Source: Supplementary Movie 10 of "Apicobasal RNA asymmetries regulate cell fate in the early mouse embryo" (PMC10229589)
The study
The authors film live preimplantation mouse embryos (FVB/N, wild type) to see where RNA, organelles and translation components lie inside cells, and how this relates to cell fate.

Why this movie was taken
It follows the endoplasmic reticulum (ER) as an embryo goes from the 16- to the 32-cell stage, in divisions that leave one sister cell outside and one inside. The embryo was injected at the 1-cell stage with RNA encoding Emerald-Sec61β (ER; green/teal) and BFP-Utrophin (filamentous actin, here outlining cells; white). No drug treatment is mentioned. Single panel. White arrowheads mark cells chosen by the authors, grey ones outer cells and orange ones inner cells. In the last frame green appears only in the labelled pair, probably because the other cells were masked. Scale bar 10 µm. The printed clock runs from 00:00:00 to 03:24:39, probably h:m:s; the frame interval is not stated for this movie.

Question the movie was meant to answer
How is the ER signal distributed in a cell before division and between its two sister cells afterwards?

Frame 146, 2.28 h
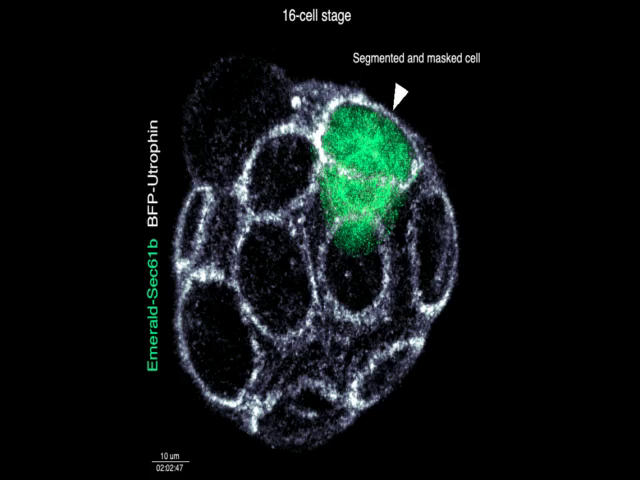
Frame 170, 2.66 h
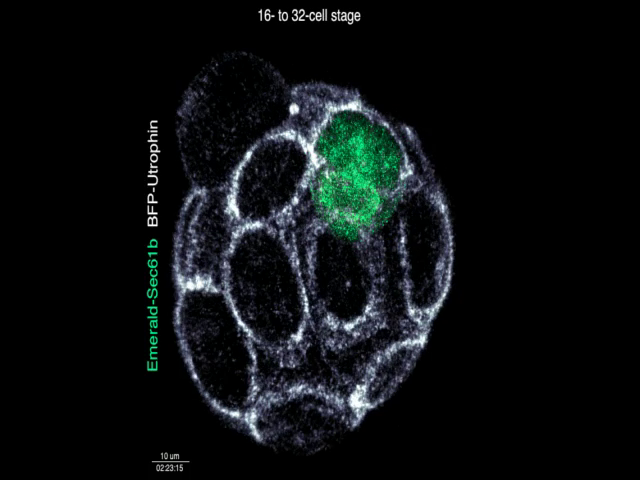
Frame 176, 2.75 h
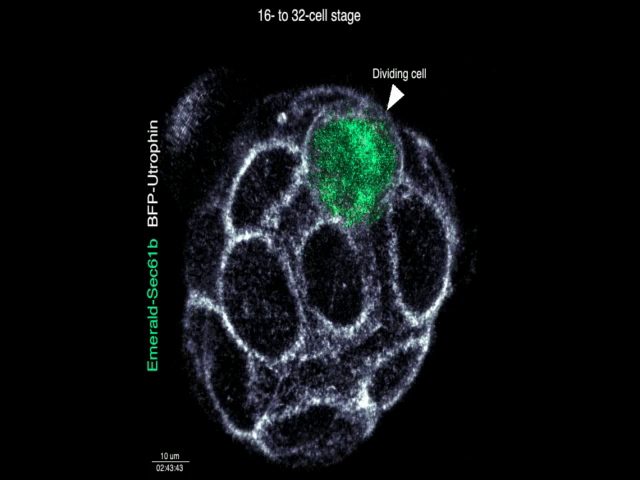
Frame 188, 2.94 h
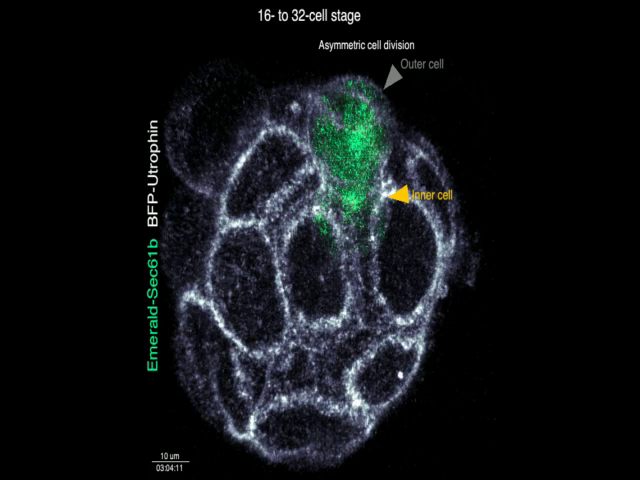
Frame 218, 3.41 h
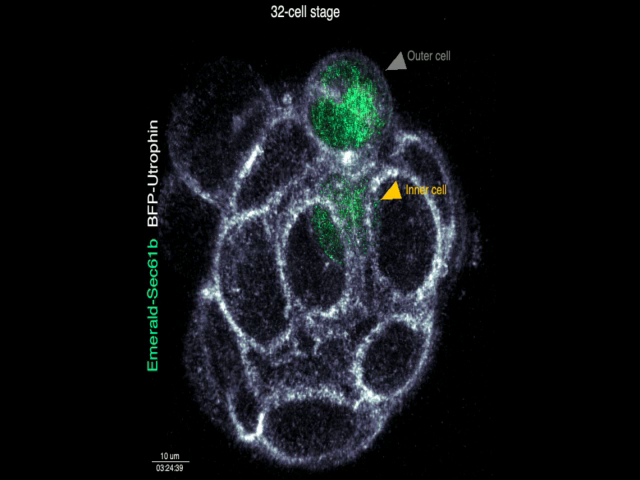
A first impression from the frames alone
A single Utrophin-positive dot persists inside a nuclear outline before that envelope disappears. Seen: with ER masked away, a small isolated dot stays inside this cell over four time points (about an hour). Overlaying the first showing puts it within the nuclear ring. At about frame 94 a brighter whitish spot lies among nested Sec61β arcs in the same cell, and one time point later no closed ring remains. Inference: this may be a nuclear actin focus, an envelope invagination with actin, or a cytoplasmic actin body above the nucleus, possibly linked to envelope remodelling. Other cells show mostly fine noise at this size. The notes did not treat the dot as a persistent structure.

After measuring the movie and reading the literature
Small actin-channel dot overlying one embryo nucleus
One cell of a mouse embryo carries a tiny bright dot in the actin-marker channel for about two hours or more before it divides, but an apparently identical dot lies outside the nuclear outline at one earlier time and the picture is not a thin slice, so the dot is most likely in the cytoplasm and need not be actin.

First, what could not be tested: there is no z-stack, chromatin marker, unlabelled control or second actin probe, so nuclear position and actin identity are unproven. Everything below concerns one dot in one cell of one movie.

Seen: a spot about 1 um or less wide in the BFP-Utrophin channel at 7 of 7 consecutive time points (T5-T11, about two hours). The masked replay repeats five of those points, so it gives a cleaner view, not new time; with green hidden the dot is neutral grey, which puts it in the BFP channel. The same blob test found exactly one spot in this cell at 11 of 13 points. In five other cells it found spots at 7/13, 4/9, 4/6, 5/6 and 2/5 points, mostly at scattered positions. Puncta are thus not special to this cell, but its steadiness is, and that favours the first reader's observation.

The nuclear reading does not hold up. From T5 to T11 the dot is within the Sec61b ring in the image plane. But at T0-T2 a matching dot sits at 0.70-0.96 of the ring radius, and at T3 it lies outside, at 1.13-1.29. It is absent at T4, so continuity is inferred; if it is one particle, it is cytoplasmic. Also, the ring interior is as bright in ER signal as the same cell's cytoplasm, while SEC61b-stained nuclei are dark in Fig. 9a and Supplementary Fig. 6k. I infer a projection or thick section, in keeping with 1.5 um z-steps, where objects above or below the nucleus appear inside it.

The link to envelope breakdown is also unsupported. The frame-94 spot is twice as bright, about 8 um away and next to an ER-bright patch, so it may be another object. The cell then enters mitosis, one event in one cell.

Best explanation: a cytoplasmic BFP-channel particle (about 75%), composition untested. Other cells contain saturated bodies, and Movie 5 shows long-lived, though larger, BFP-channel bodies among LAMP1/RNA vesicles. Against this: the 7 of 7 positions within the ring, and no depth data. A nuclear focus remains possible (about 12%).

I found no mention in the text passages, Figs 3, 5, 8, 9, Supplementary Figs 3 and 6 or the reviewer file. The nearest known result is the nuclear F-actin network before envelope breakdown in mouse embryos, with a utrophin accumulation in zebrafish. Only a single punctum of unknown location is left, so interest is low.

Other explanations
(1) Intranuclear Utrophin-positive focus, about 12%. For: in the ring in XY 7 of 7 points, steady, before mitosis; nuclear F-actin is known in early embryos. Against: outside the ring at T3 if the same dot; published form is a network or accumulation; no depth. (2) MTOC/centrosome-like cytoplasmic focus (a special case of a cytoplasmic dot) that becomes the T12 ER-linked spot, about 7%. For: white spot next to an ER patch at T12, compact ER mass at T13-T15. Against: about 8 um jump, doubled brightness, no marker. (3) Envelope invagination with actin, about 4%. For: position near the rim at several points, nested arcs at T12. Against: no matching green spot at T5-T11 (G-R lower than surround, though compressed colour is unreliable). (4) Noise or compression, about 2%: contradicted by persistence and random-site control. Link to envelope remodelling: 1 cell, 1 event, uncertain object at T12; no timing relation can be shown.

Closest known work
Nearest: PMC12719554 (opened), commentary on Hernandez et al.: mouse/human embryos, cable-like nuclear F-actin network in interphase and prophase, then a peri-spindle shell. Same: organism, nuclear actin before envelope breakdown, live F-actin probe. Differs: network in the nucleus, not one dot; primary paper not found in search. PMC10214854 (opened): zebrafish embryos, utrophin probe accumulates in nuclei, peaks near breakdown, then patches by chromosomes. Differs: species, nucleus-wide, nuclear position shown. PMC10226985 (opened): mouse embryos, F-actin mesh from cortex to nucleus in cytoplasm. Differs: mesh, no isolated dot in the passages read. PMC8977058 (opening of abstract only): nuclear F-actin in oocytes. Baarlink 2017 and Okuno 2020 (mouse embryo nuclear F-actin): known only as cited in PMC10214854. Left as new: only a single small trackable punctum in one cell, location and identity unknown.

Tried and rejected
Noise/compression: rejected. Replay as independent time points: rejected. Other cells show only fine noise: partly wrong, z>7 puncta occur in all five comparison cells, but none as steadily. Green at the dot as a test for an ER fold: abandoned, compressed colour unreliable at 1 um. First automatic cell masks lost several cells and time points; replaced by hand-seeded cells. Novelty label 'artefact' refers to the nuclear reading (projection overlap), not to the dot, which is real.

